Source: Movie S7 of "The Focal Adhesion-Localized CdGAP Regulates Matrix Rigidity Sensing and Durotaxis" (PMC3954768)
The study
The authors use siRNA to deplete cdGAP, a GTPase activating protein for Rac1 and Cdc42 that localizes to focal adhesions, in human U2OS osteosarcoma cells. They compare the cells on fibronectin-coated PDMS gels of different stiffness, soft (about 1 kPa) and hard (about 1 MPa).

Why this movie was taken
It is one of four matching conditions (control or cdGAP siRNA, soft or hard PDMS). This one shows cdGAP siRNA-treated cells on soft PDMS; which of the two cdGAP siRNAs was used is not stated. The cells stably express vinculin-YFP, a focal adhesion marker, at levels that vary from cell to cell. Single greyscale panel, live confocal fluorescence, 63x oil objective. One image every 2 min; 46 frames, so about 90 min if each frame is one time point. No clock or scale bar is visible in the frames supplied.

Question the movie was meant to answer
How do vinculin-YFP-marked adhesions behave over time in cdGAP siRNA-treated cells on a soft substrate?

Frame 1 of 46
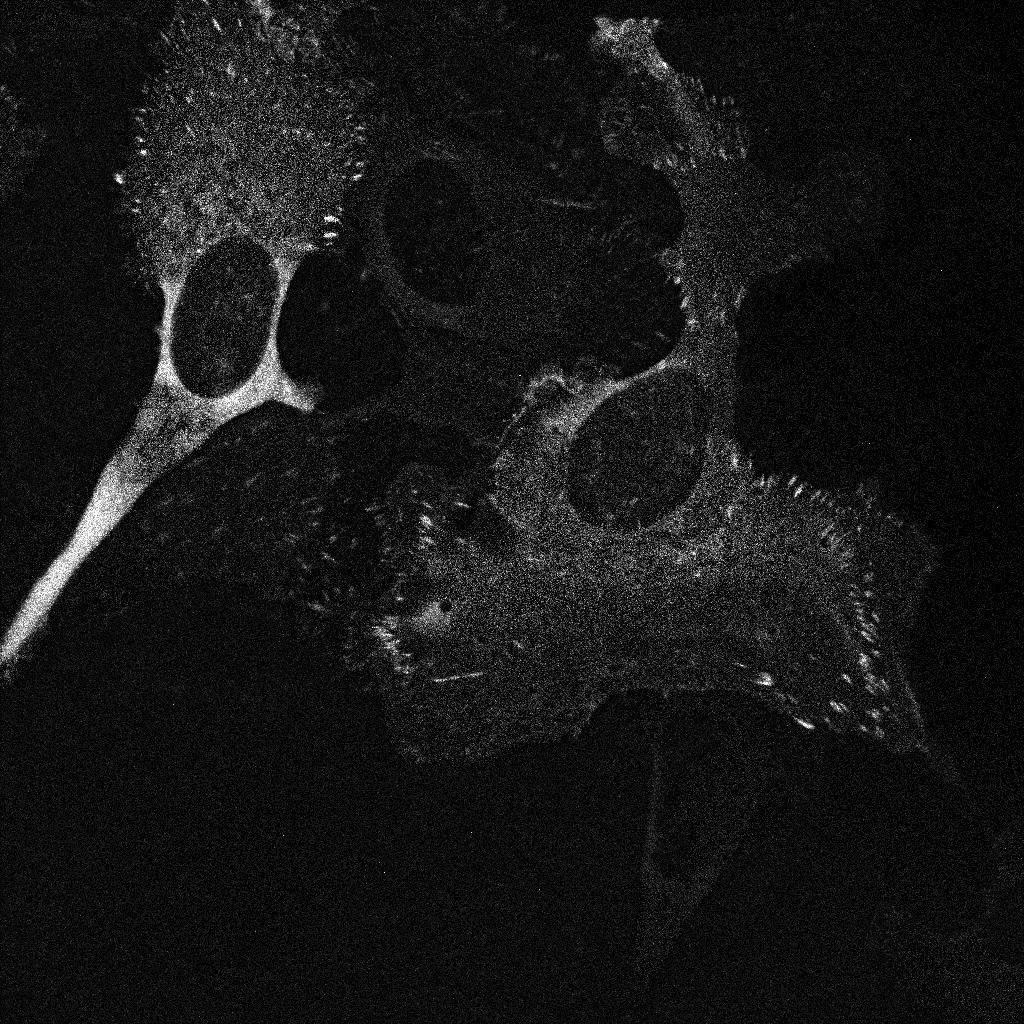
These U2OS cells grip fibronectin on a soft gel through integrin adhesions, where vinculin binds stretched talin and links it to contractile actin. The rest of the vinculin is a cytosolic, largely autoinhibited pool, so the reporter shows both: streaks at adhesions and a diffuse haze that leaves the nuclei dark. Rac1 and Cdc42 drive protrusion and new adhesions, and cdGAP switches them off by promoting GTP hydrolysis. Depleting it should probably prolong their activity, and the movie asks how adhesions then form, mature and disassemble where soft substrate usually limits force build-up.

At the start the cells are already spread and polarized, with many small adhesions concentrated at their margins. One cell has a broad, adhesion-fringed body, a nucleus at its narrowed waist and a long tapering tail, which suggests it is migrating body-first. The tail's strong signal is diffuse, so it probably reflects thick cytoplasm rather than strong adhesion. The large neighbouring cell carries rows of short adhesions along its lateral edge, with larger ones flanking a concave edge, a shape consistent with contractile tension between anchor points. Fainter neighbours also have adhesions; their dimness mainly reflects lower expression. Turnover and direction of movement cannot be judged yet.

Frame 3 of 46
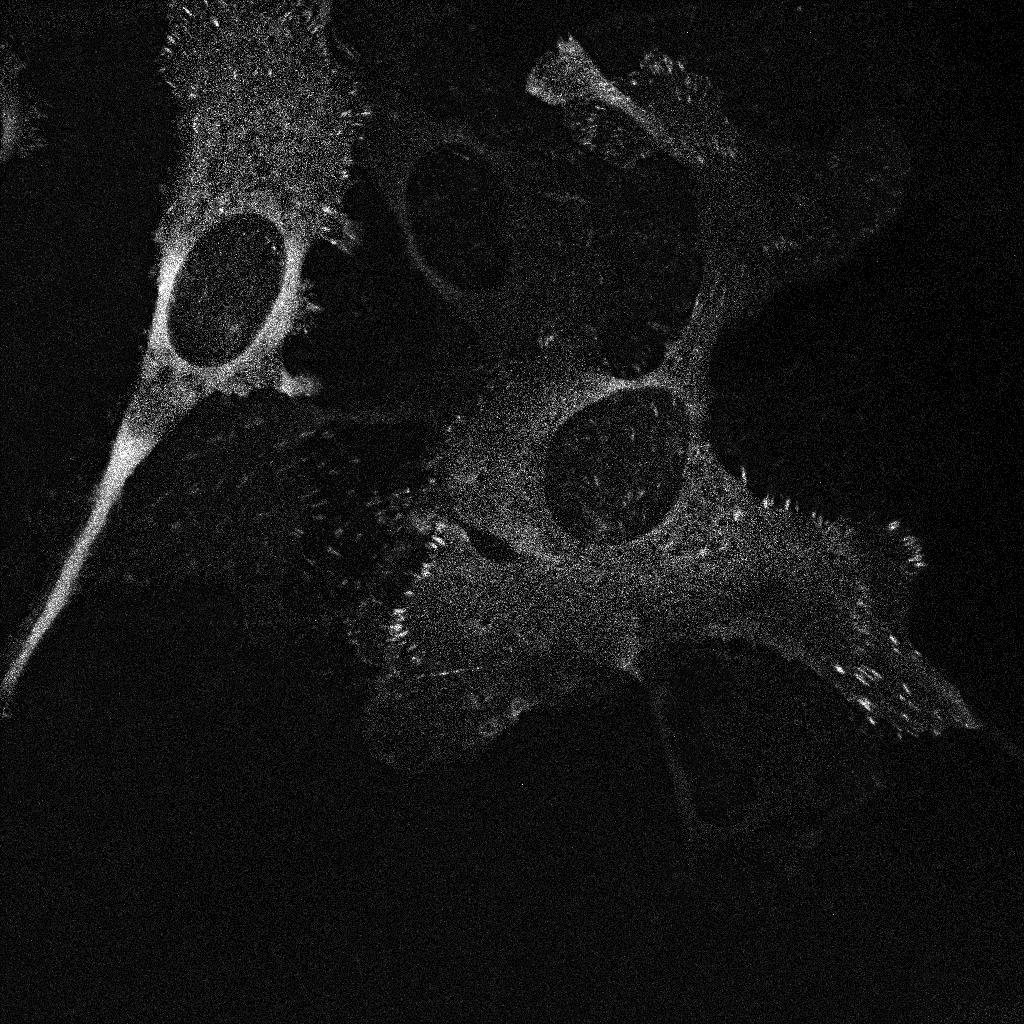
Within about 4 min at the stated interval, these cdGAP-depleted cells are already dismantling old adhesions and building new ones, so many contacts seem short-lived on the soft gel. In the tailed cell the adhesions along the outer side of the body disappear as that edge draws in. The nucleus moves toward the body and the tail thins, which supports the body-first migration suggested earlier. A small adhesive protrusion beside the nucleus came and went within this interval, while fresh short adhesions now fringe the opposite flank.

The large cell loses much of its lateral row, and vinculin concentrates at two corners as the edge between them bows inward. Probably actomyosin pulls in the poorly anchored edge while the corners hold; one corner also extends outward. Its margin near the nucleus advances, consistent with Rac1-driven protrusion, but Rac1 activity is not measured and without the control this cannot be attributed to cdGAP loss. A long, thin adhesion just inside the lower lobe dims but persists, so turnover is uneven.

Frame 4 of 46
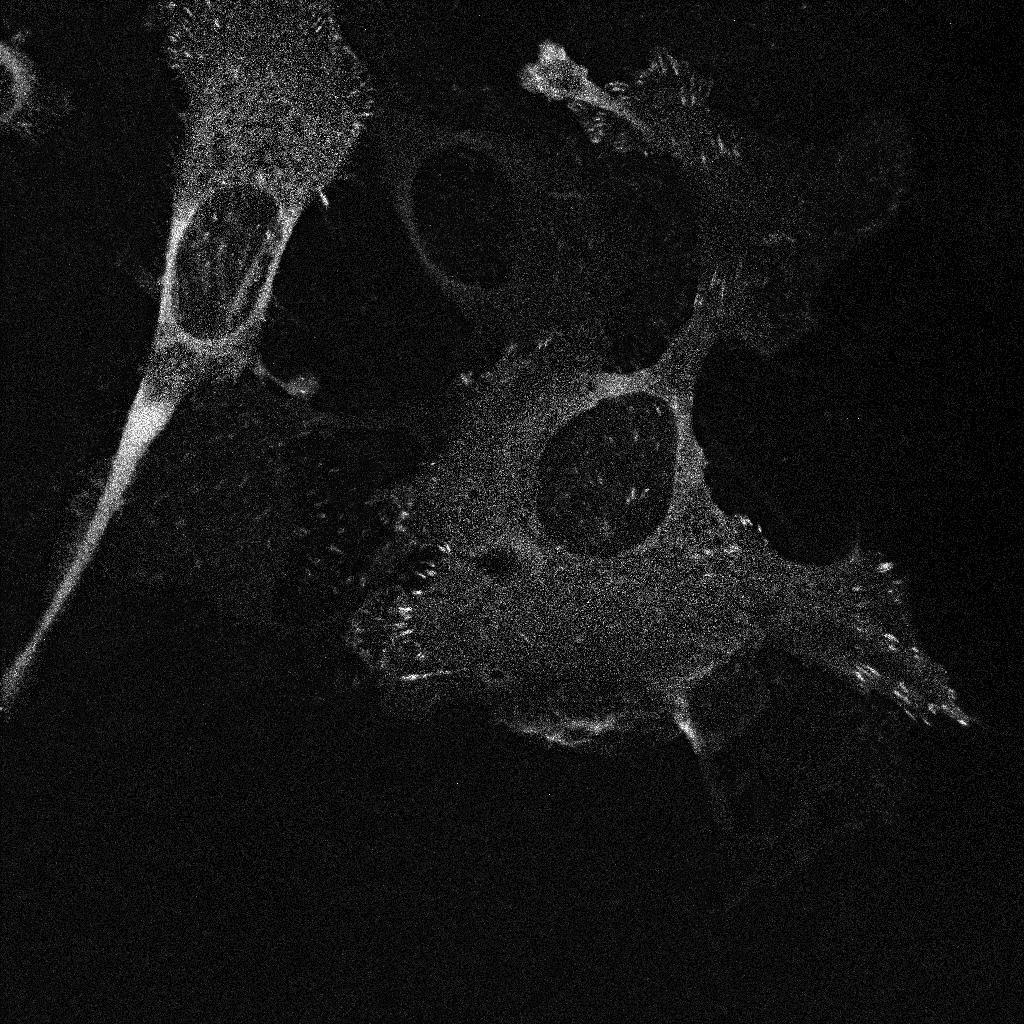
The tailed cell pulls its body forward while releasing the short adhesions that had just formed beside the nucleus. Those contacts are gone as that edge draws in, so some adhesions last only a few minutes. One strong adhesion remains at the shoulder, and a small lobe stays attached to the gel by a thin stalk, a retraction tether held by its tip. The nucleus advances again and narrows, now with lengthwise streaks, probably envelope folds from lateral squeezing, though a focus shift could also reveal them.

In the large cell, the row of adhesions between nucleus and corner is lost and the edge collapses into a deep arc, supporting the idea that contraction wins where anchorage fails. The corner adhesions hold. The opposite margin pushes outward with a bright, vinculin-bearing band along its edge, probably a ruffling front that has few adhesions as yet, while its lower side lobe withdraws. Adhesions persist or form along the adjacent flank, and the long one brightens again.

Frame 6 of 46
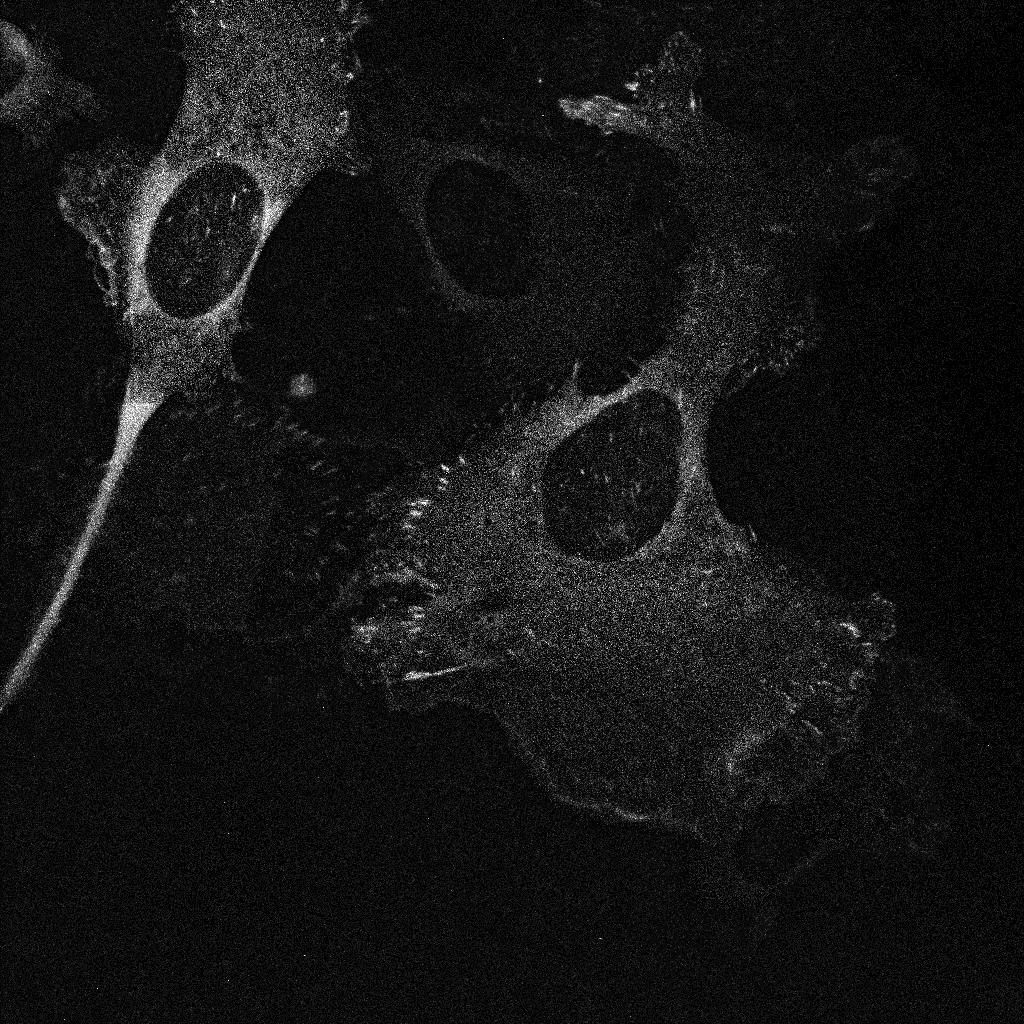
The large cell shifts its effort from one flank to another: the corner that had resisted contraction now lets go, while the opposite margin spreads. Most adhesions along the extended corner are lost as it retracts within about 2 min, leaving a few bright contacts that then fragment into small, irregular ones. Tension can probably relax there, and the deep concave arc fills in. The vinculin-bearing band at the opposite margin keeps travelling outward with the edge, supporting an advancing, ruffling front. Few distinct adhesions trail it. New ones do form along the side flank and on a widening fan beyond the nucleus. The long adhesion persists and about doubles in length, so it is growing while its neighbours turn over.

The tailed cell loses its shoulder adhesion, and its tether parts, stranding the tip as a small remnant. On the opposite flank, short ruffles grow into a broad lamella and the nucleus shifts toward it, suggesting the cell is turning. Rac1-driven actin assembly could power both fronts, but neither Rac1 nor actin is imaged.

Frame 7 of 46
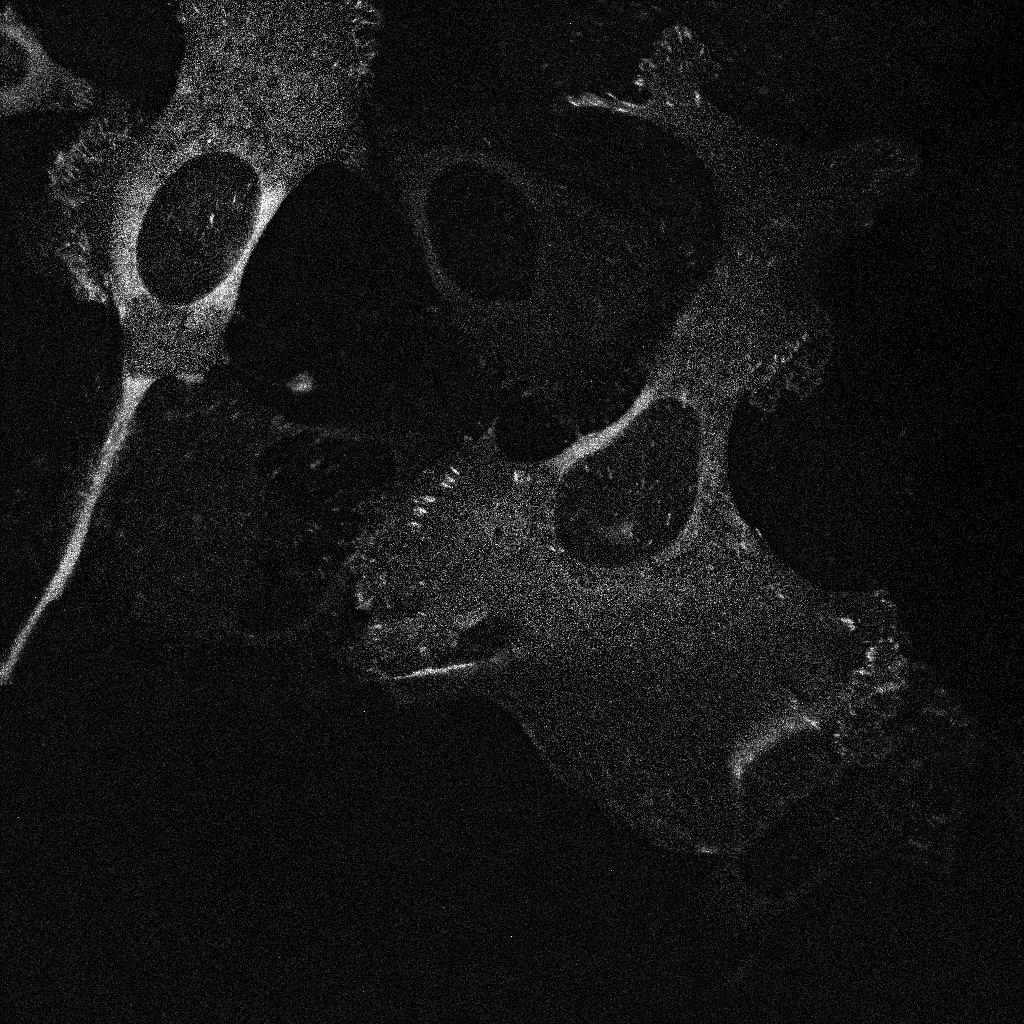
The large cell now pulls in the side where its nucleus lies close to the margin. Within about 2 min it loses the small protrusions there, and the edge snaps into a concave notch, leaving a thin cytoplasmic rim pressed against the displaced nucleus. Contraction is probably outpacing anchorage again. Beside the notch, a row of short adhesions holds. The earlier ruffling front also falters: its vinculin band fades and much of that edge withdraws, with one small contact at its tip, while a second band brightens beside the far corner, where the cell overlies a faint neighbour. By contrast, the long adhesion brightens and now lies close to the retracting margin, as expected if it carries load. A vinculin-free space now lies just inside it, either a gap in the thin lamella or a large vesicle. The fan beyond the nucleus gathers brighter adhesions.

The tailed cell keeps widening its new lamella, which carries fine radial streaks, and builds short adhesions along the opposite side of its body. The nucleus and tail base advance together, supporting continued body-first movement. The short, sharp streaks over the nucleus fit adhesions beneath it, unlike the long lengthwise folds seen while it was narrowest.

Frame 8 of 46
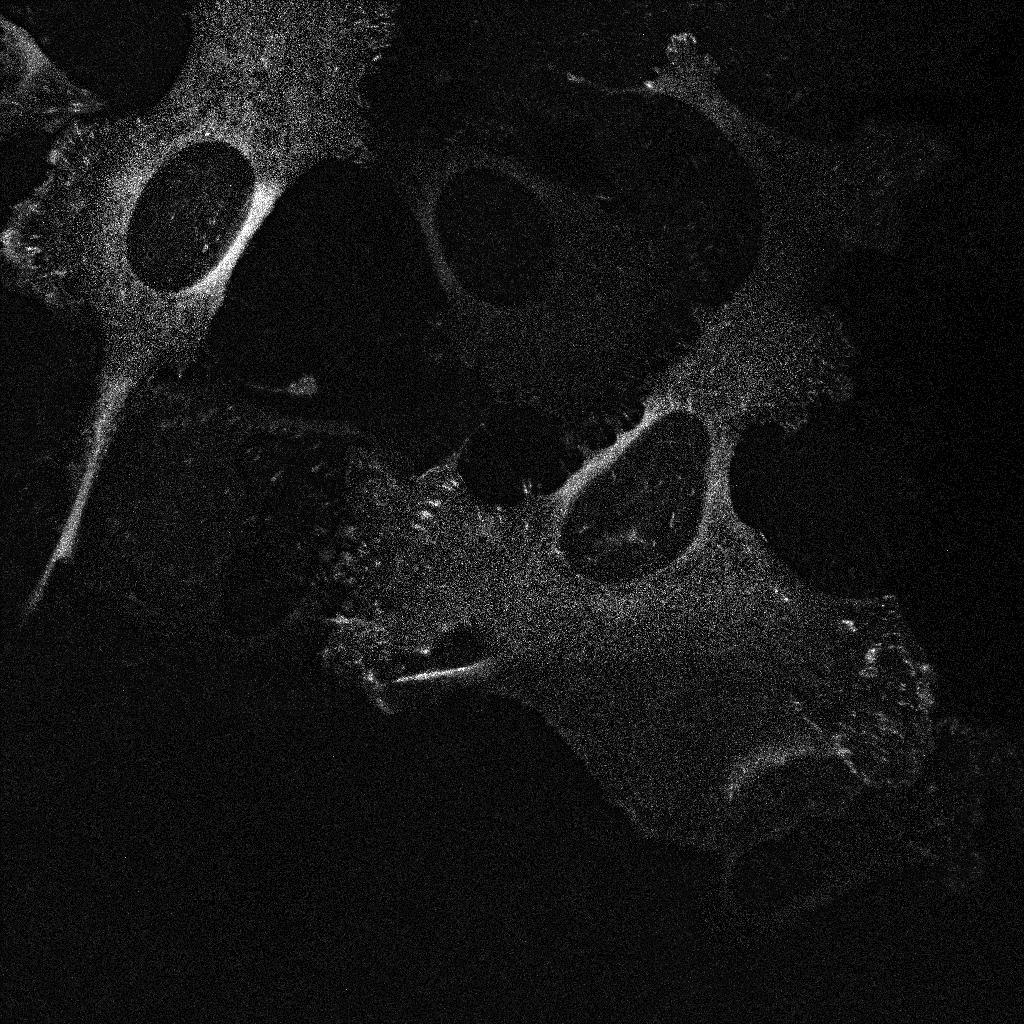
The tailed cell commits further to its turn: its new lamella pushes outward and builds bright contacts at its tip as the rear lets go. The nucleus moves toward that front, the shelf at the tail base draws into a smooth taper, and the tail thins and shortens. Actomyosin contraction probably helps reel it in. A thin thread now runs from the stranded remnant toward the cell, so the tether may not have parted cleanly as I said; it could have lain out of focus.

In the large cell, the long arm loses grip. The fan at its end shrinks to a knob. Beside it, a bright, diffuse side process, probably filled with cytoplasm, thins from a bar to a fine retraction fibre, and the concave edge deepens. The notch beside the nucleus also widens, leaving a scalloped rim, yet nearby short adhesions hold and the long one reaches its brightest so far. Meanwhile the far corner advances with many small adhesions behind its edge, consistent with new contacts forming under protrusion, while the vinculin band beside it dims.

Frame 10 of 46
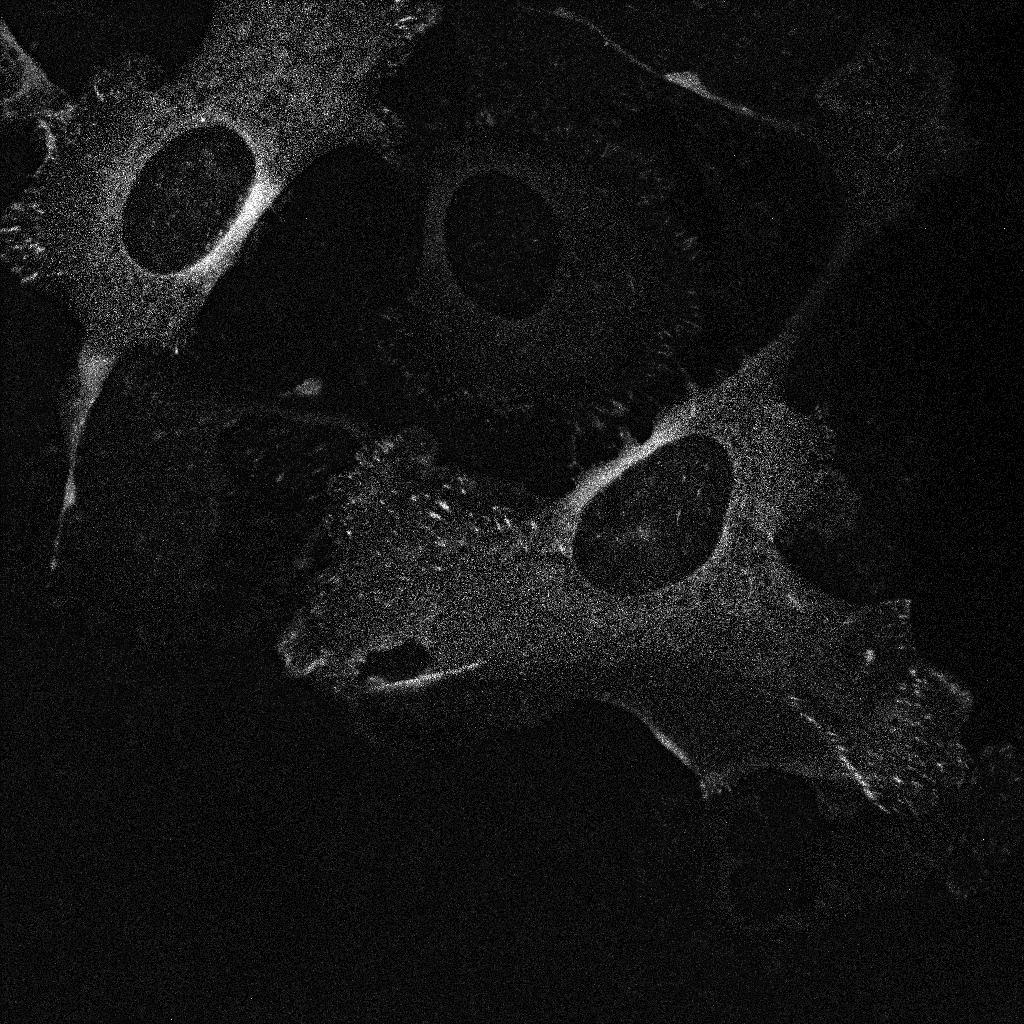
The large cell gives up its long arm and puts its effort into the opposite end. The arm thins within about 4 min to a fine strand with one swelling, as its terminal knob loses its adhesions. Contraction and draining cytoplasm could both leave such a retraction fibre. Meanwhile the far corner advances with many short, aligned adhesions behind it, and a line of contacts nearby lengthens and brightens, consistent with maturation under tension. The adjoining lower margin instead pulls in to a taut, vinculin-rich concave edge held at a small point.

The hollow on the far side of the nucleus refills in the last 2 min as a new lobe spreads into it, so that retraction is reversible. The notch on the near side stays largely open, although new short adhesions extend the flank row toward it. The long adhesion endures while faint lamella spreads past it.

In the tailed cell, the tail shortens and beads as adhesions persist at the lamella's tip, though part of that front now caves in. The streaks over its nucleus have gone, through disassembly or a focus shift.

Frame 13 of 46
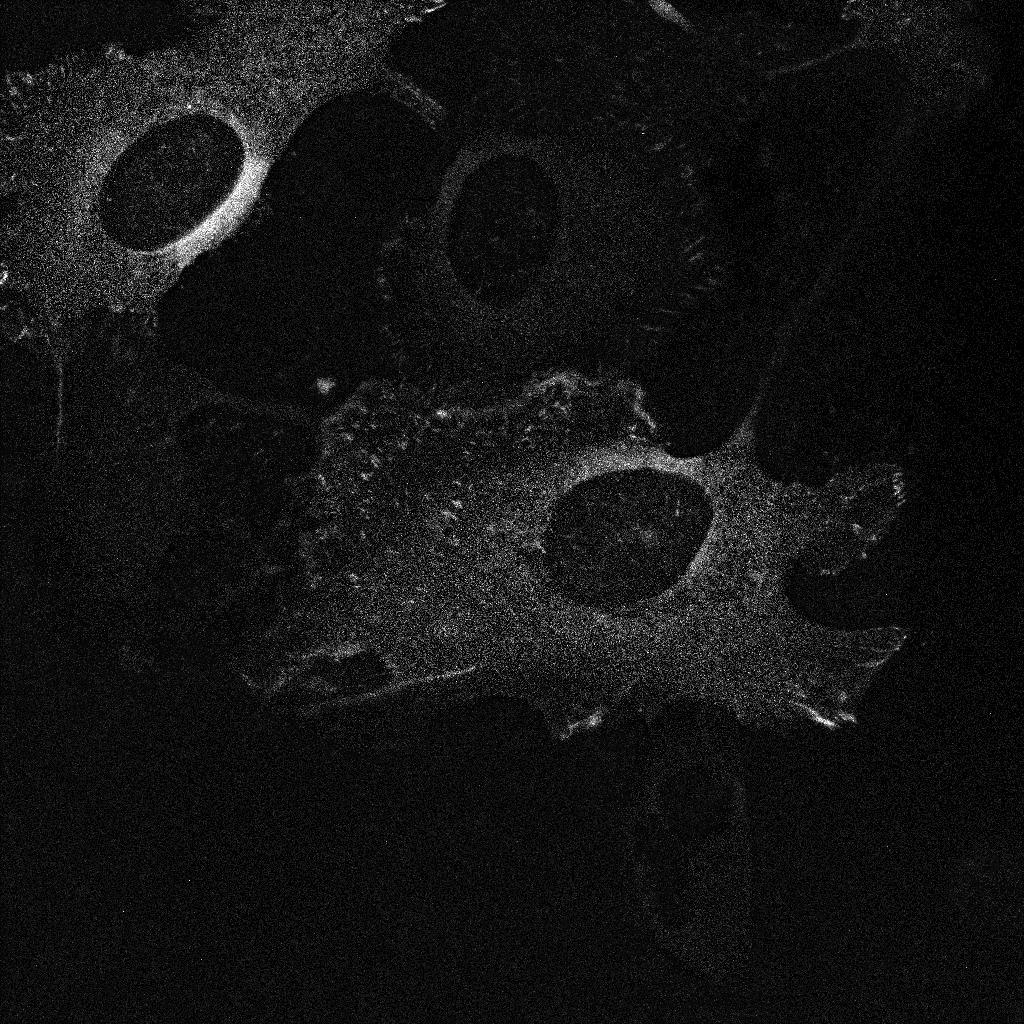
The large cell abandons the corner it had just been advancing and redirects protrusion beside its nucleus. At that corner, the many short adhesions first lengthen and align, then brighten into a tight cluster as the edge draws in, leaving a few streaks after about 6 min. Growth during retraction fits tension recruiting vinculin before the contacts slide or release, so here brightening did not mean lasting anchorage. On the opposite flank, lamella fills the hollow and advances with a vinculin-rich, ruffled front. Small adhesions dot the area behind it, and the nucleus shifts and turns its long axis. A second lobe grows on the far side and gains contacts at its tip. The long adhesion survives but dims, perhaps losing load, though focus could contribute.

The tailed cell completes most of its rear retraction: the beads and tail base are drawn in or drain away, leaving a short, faint thread, as the nucleus moves forward again.

